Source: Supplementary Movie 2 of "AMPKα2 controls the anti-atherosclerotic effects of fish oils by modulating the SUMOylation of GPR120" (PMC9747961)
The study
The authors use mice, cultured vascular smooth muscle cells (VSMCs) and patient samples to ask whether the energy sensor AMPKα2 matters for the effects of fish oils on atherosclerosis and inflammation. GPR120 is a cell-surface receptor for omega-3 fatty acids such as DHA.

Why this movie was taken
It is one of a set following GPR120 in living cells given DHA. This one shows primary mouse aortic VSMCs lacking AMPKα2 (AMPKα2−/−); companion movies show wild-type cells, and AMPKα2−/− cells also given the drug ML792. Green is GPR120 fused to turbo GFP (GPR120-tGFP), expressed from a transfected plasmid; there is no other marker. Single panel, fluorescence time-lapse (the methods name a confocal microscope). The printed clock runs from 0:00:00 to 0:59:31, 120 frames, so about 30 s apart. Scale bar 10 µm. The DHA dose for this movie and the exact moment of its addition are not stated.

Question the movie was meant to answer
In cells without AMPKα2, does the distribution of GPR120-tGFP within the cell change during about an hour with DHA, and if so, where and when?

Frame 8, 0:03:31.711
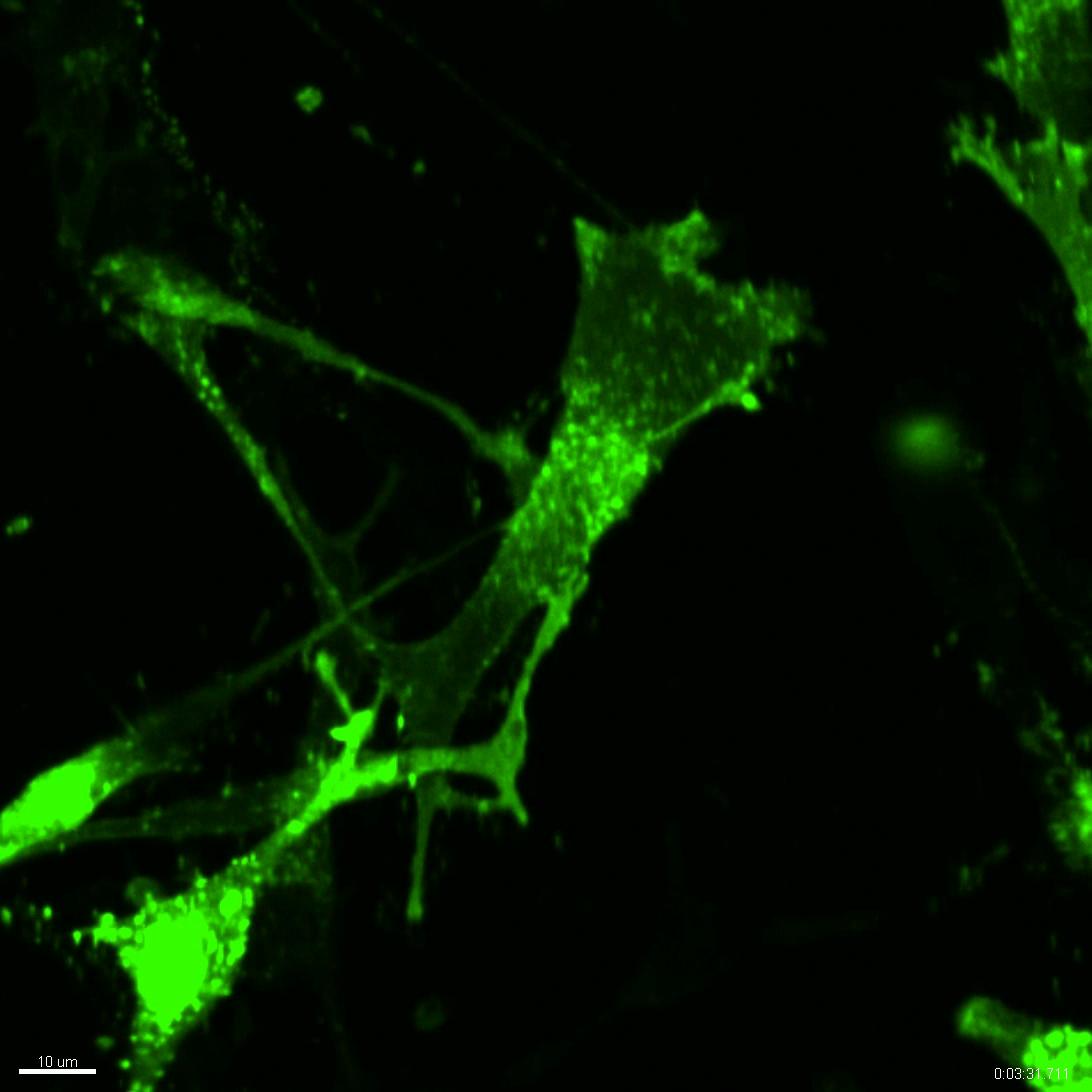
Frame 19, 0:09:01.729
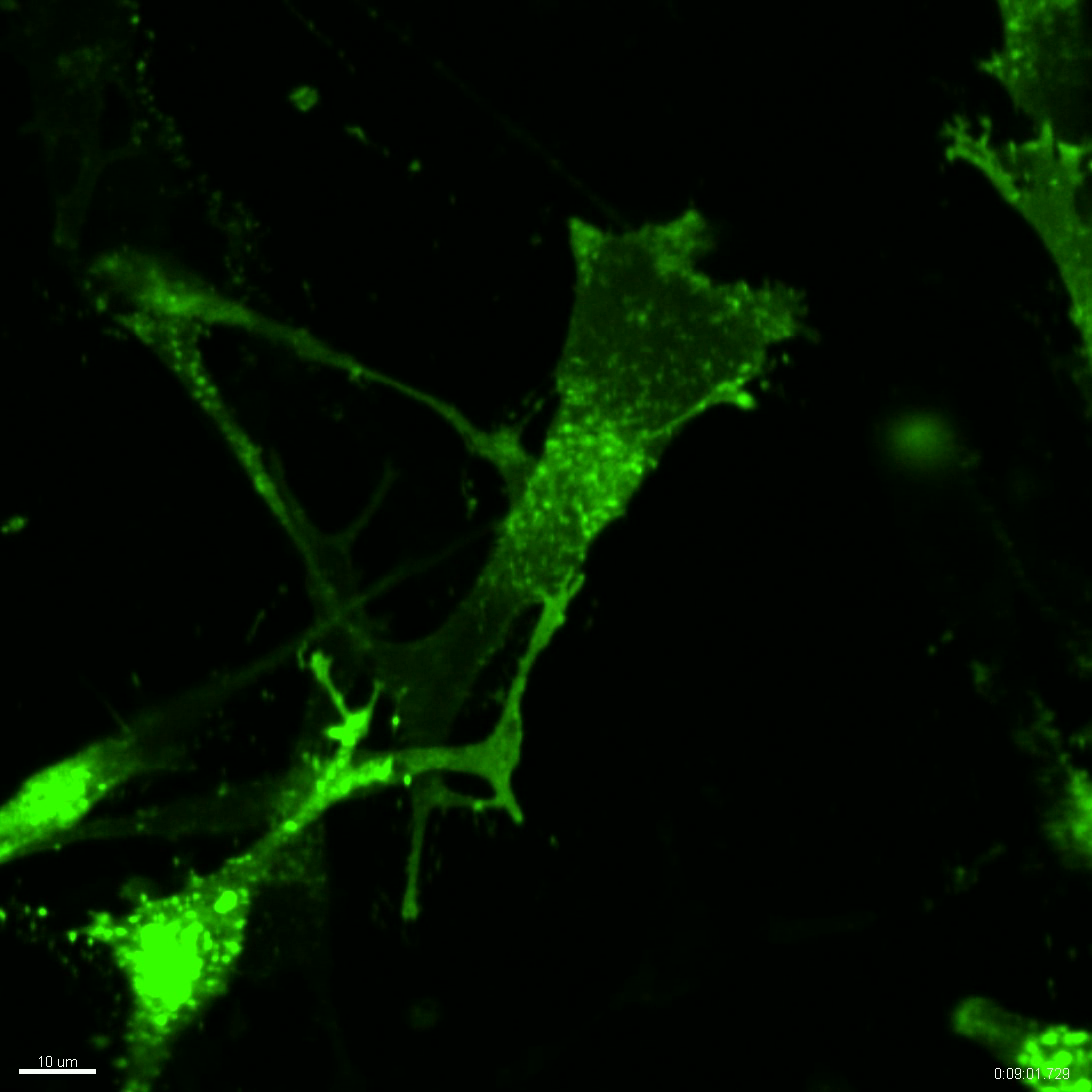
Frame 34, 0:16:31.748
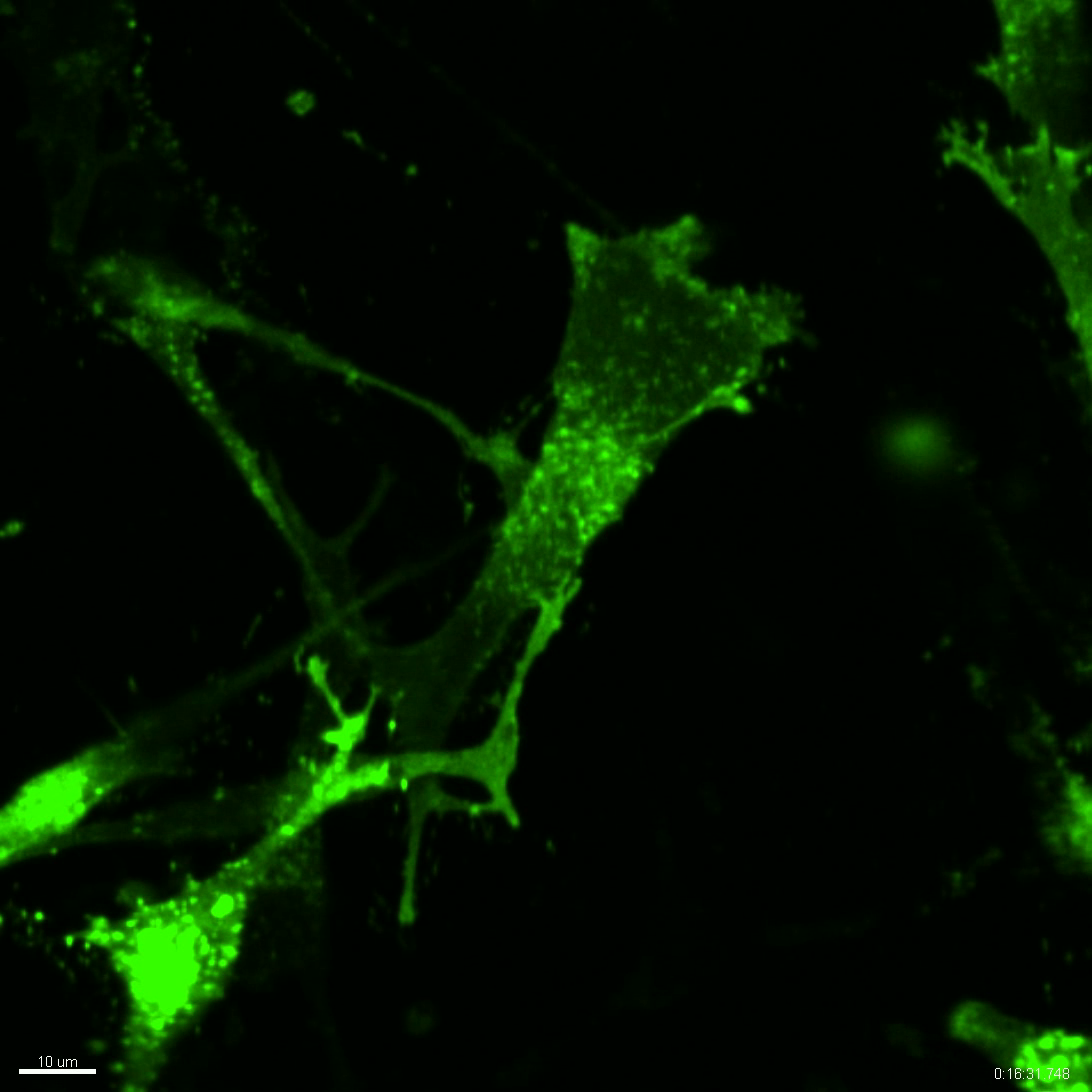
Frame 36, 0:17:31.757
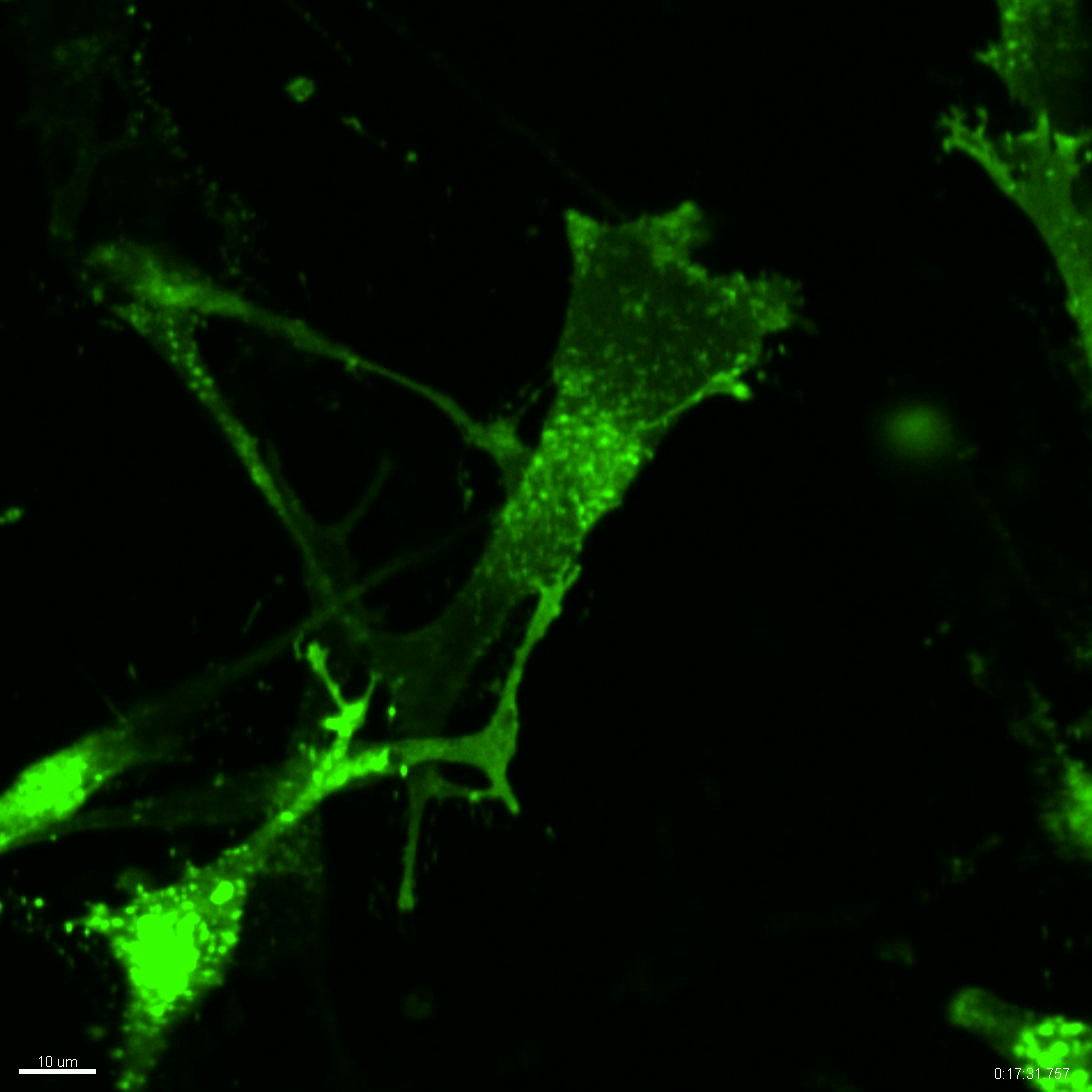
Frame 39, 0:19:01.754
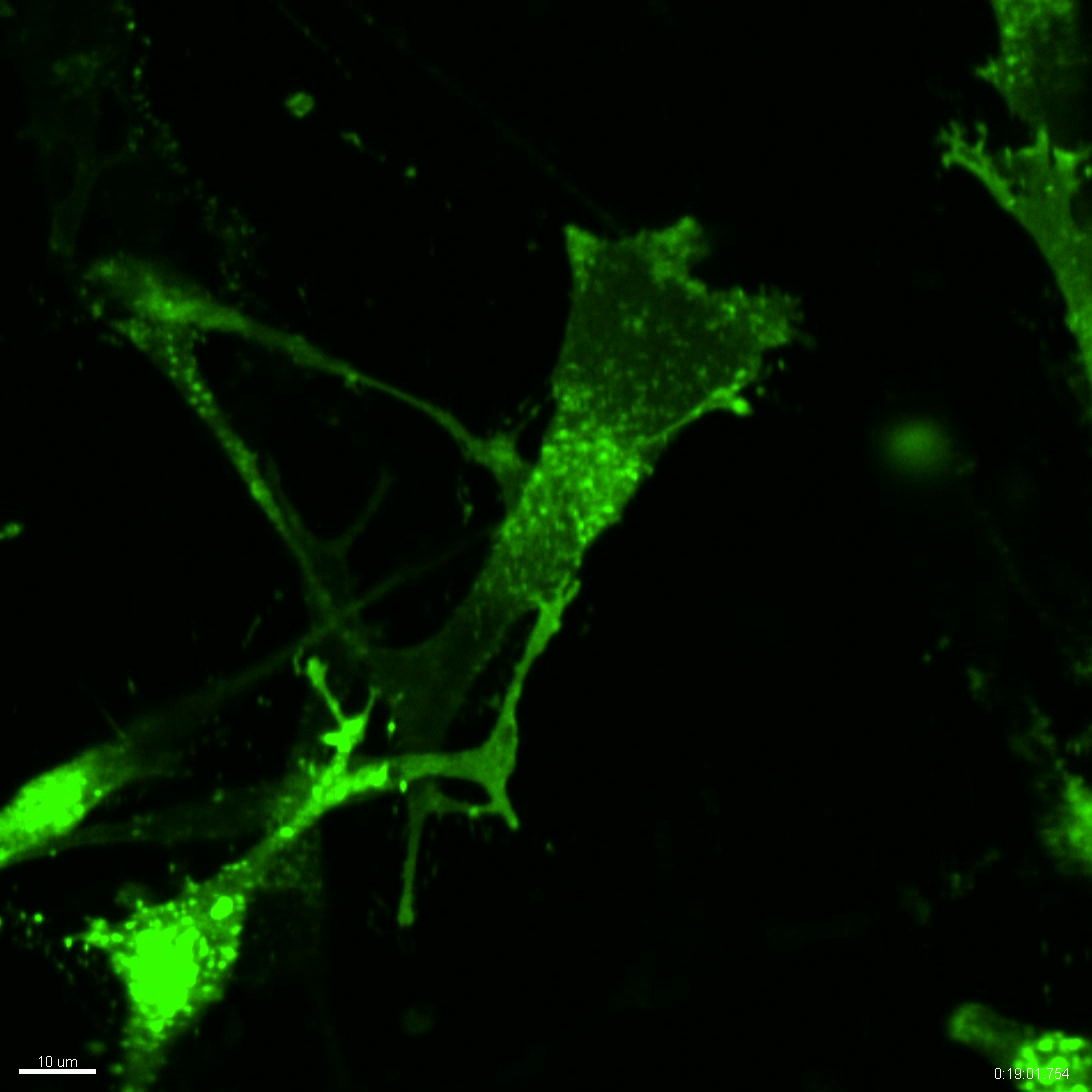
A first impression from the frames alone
Every GPR120-bearing structure in the attached cells is still for an hour. Frames: puncta, large beads, ruffles and process tips keep their mutual arrangement from the first clear frames to the end, while faint loose fragments move independently, so the recording itself is not frozen. Known: living smooth muscle cells move endosomes within seconds to minutes and remodel ruffles within minutes. Inference: the cells are arrested (dead, fixed, cold or energy-depleted) or in an unusual immobile state. The apparent surface retention of GPR120 without AMPKα2 would then not test receptor uptake. The alternative worth pursuing is a real cytoplasmic freeze, since loss of an energy-sensor subunit under a fatty-acid load could starve motors and actin of ATP.

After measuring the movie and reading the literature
The knockout cells in this movie are immobile
In the one movie field shown for cells lacking AMPKα2, nothing attached to the dish moves for an hour, whereas two other fields of the same genotype given the same fatty acid do move, so this field was probably fixed, dead or otherwise arrested and cannot show that the receptor specifically failed to respond.

What cannot be tested comes first: there is no viability marker, live-imaging record or raw file, so the cause of the stillness is inferred. The stillness itself is measured, in one field.

A living smooth muscle cell normally shuttles vesicles and ruffles its edges. In Movie 2 none of this is seen. All 6 of 6 regions of attached cells keep their texture, with median correlation 0.98 over 60 frames and 0.94-0.99 over 100, against 0.41 at mismatched places. Of 116 spots in the central cell, 97% stay within 1.5 px over 59 frames, and the tracker detects planted motion of 0.3 px per frame. Loose material drifts and consecutive frames differ, so the file is not a repeated still. The stillness is present from frame 1. Against perfect stillness, only 77-82% of spots stay within 1.5 px when the two frames differ 1.29-fold in brightness, compared with 97-99% when brightness matches; focus is the likely reason, but slight slow motion is not excluded.

The decisive comparison is with the companions. Movie 4 has the same knockout genotype, wild-type receptor and DHA dose, yet its texture falls to 0.52 in 60 frames. Movie 5, also knockout, moves in its central cell, although 29-34% of its patches persist, so it is the weaker control. Two of 2 other trackable knockout fields therefore contain moving cells, which speaks against genotype plus DHA as a sufficient cause. The likeliest account is a field that was fixed, dead or damaged before filming, about 80%. Cold, light damage and an energy-starved cytoplasm remain possible. The Methods passage headed 'Immunofluorescence and time-lapse imaging' gives only fixation and staining, which is incomplete reporting rather than proof.

The paper says receptor localisation 'did not change' here and uses this field as its example. In an arrested field the receptor could not have moved, so this movie cannot support a specific trafficking block. The claim does not rest on it alone: 15 cells are plotted, and fractions and fixed-cell staining are separate evidence. How many plotted cells came from still fields is unknown.

The nearest paper opened, on ATP-depleted Jurkat cells, already links vesicle motion to metabolic activity. What is left is a caution about one example movie. The test is a viability dye and a lysosome or transferrin marker in the same knockout cells, with and without DHA.

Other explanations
1. Living cells with an ordinary, static receptor pool: about 4%. Vesicles and ruffles should still move, as in Movie 4.
2. AMPKα2 loss plus DHA starves the cytoplasm of ATP: about 4%. For: genotype and treatment match. Against: 2 of 2 other trackable knockout fields with DHA move, and there is no onset. ATP was not measured.
3. Cold stage: about 6%. Cooling normally slows rather than abolishes motion (established knowledge). Temperature is not stated. Clock excesses of 0.55, 1.7, 2.2 and 3.6 s could fit one multi-position run, but stage jitter does not correlate between movies, so a shared temperature is not shown.
4. Phototoxic arrest: about 6%. Blue light lowers motility in another cell line, but stillness begins at frame 1; prior exposure is unknown.
5. Repeated or frozen recording: excluded.
6. Tracker blind to motion: excluded by planted motion and three companions.

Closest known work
Nearest opened: PMC7514293 (passages read): vesicle motion in live Jurkat cells falls after deliberate ATP depletion, but thermal diffusion is still measured. Same: motion as a sign of metabolic activity. Differs: cell, seconds scale, known cause.
PMC9747961 (source, passages read): same movie; reports unchanged receptor location, not field-wide arrest.
PMC4850707 (passages read): energy-depleted yeast lose organelle mobility; also states that energy depletion stops motor movement in mammalian cells.
PMC4811765 (passages read): glucose starvation confines macromolecules in yeast, not explained by ATP fall alone.
PMC8718804 (passages read): strong blue light reduces PC3 cell motility.
PMC8342753 (opening only): AMPK activation inhibits smooth muscle migration, opposite in direction to a simple AMPK-loss freeze.
Left as new: only the measurement that this published example field is motionless; no new biology.

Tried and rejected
DHA-triggered freeze during the movie: rejected, still from frame 1. Brightness dip as receptor traffic: rejected, shared with the out-of-focus blob. One shared multi-position run: not proved, stage jitter in y correlates only -0.12 to -0.06 with this movie. First jitter attempt gave no output. Movie 3 not tracked. Residual displacement as real motion: not resolved; it follows brightness mismatch. Movie 5 grows stiller late (4-frame correlation 0.94 to 0.98) while its cell swells and brightens; whether it is dying is untested.

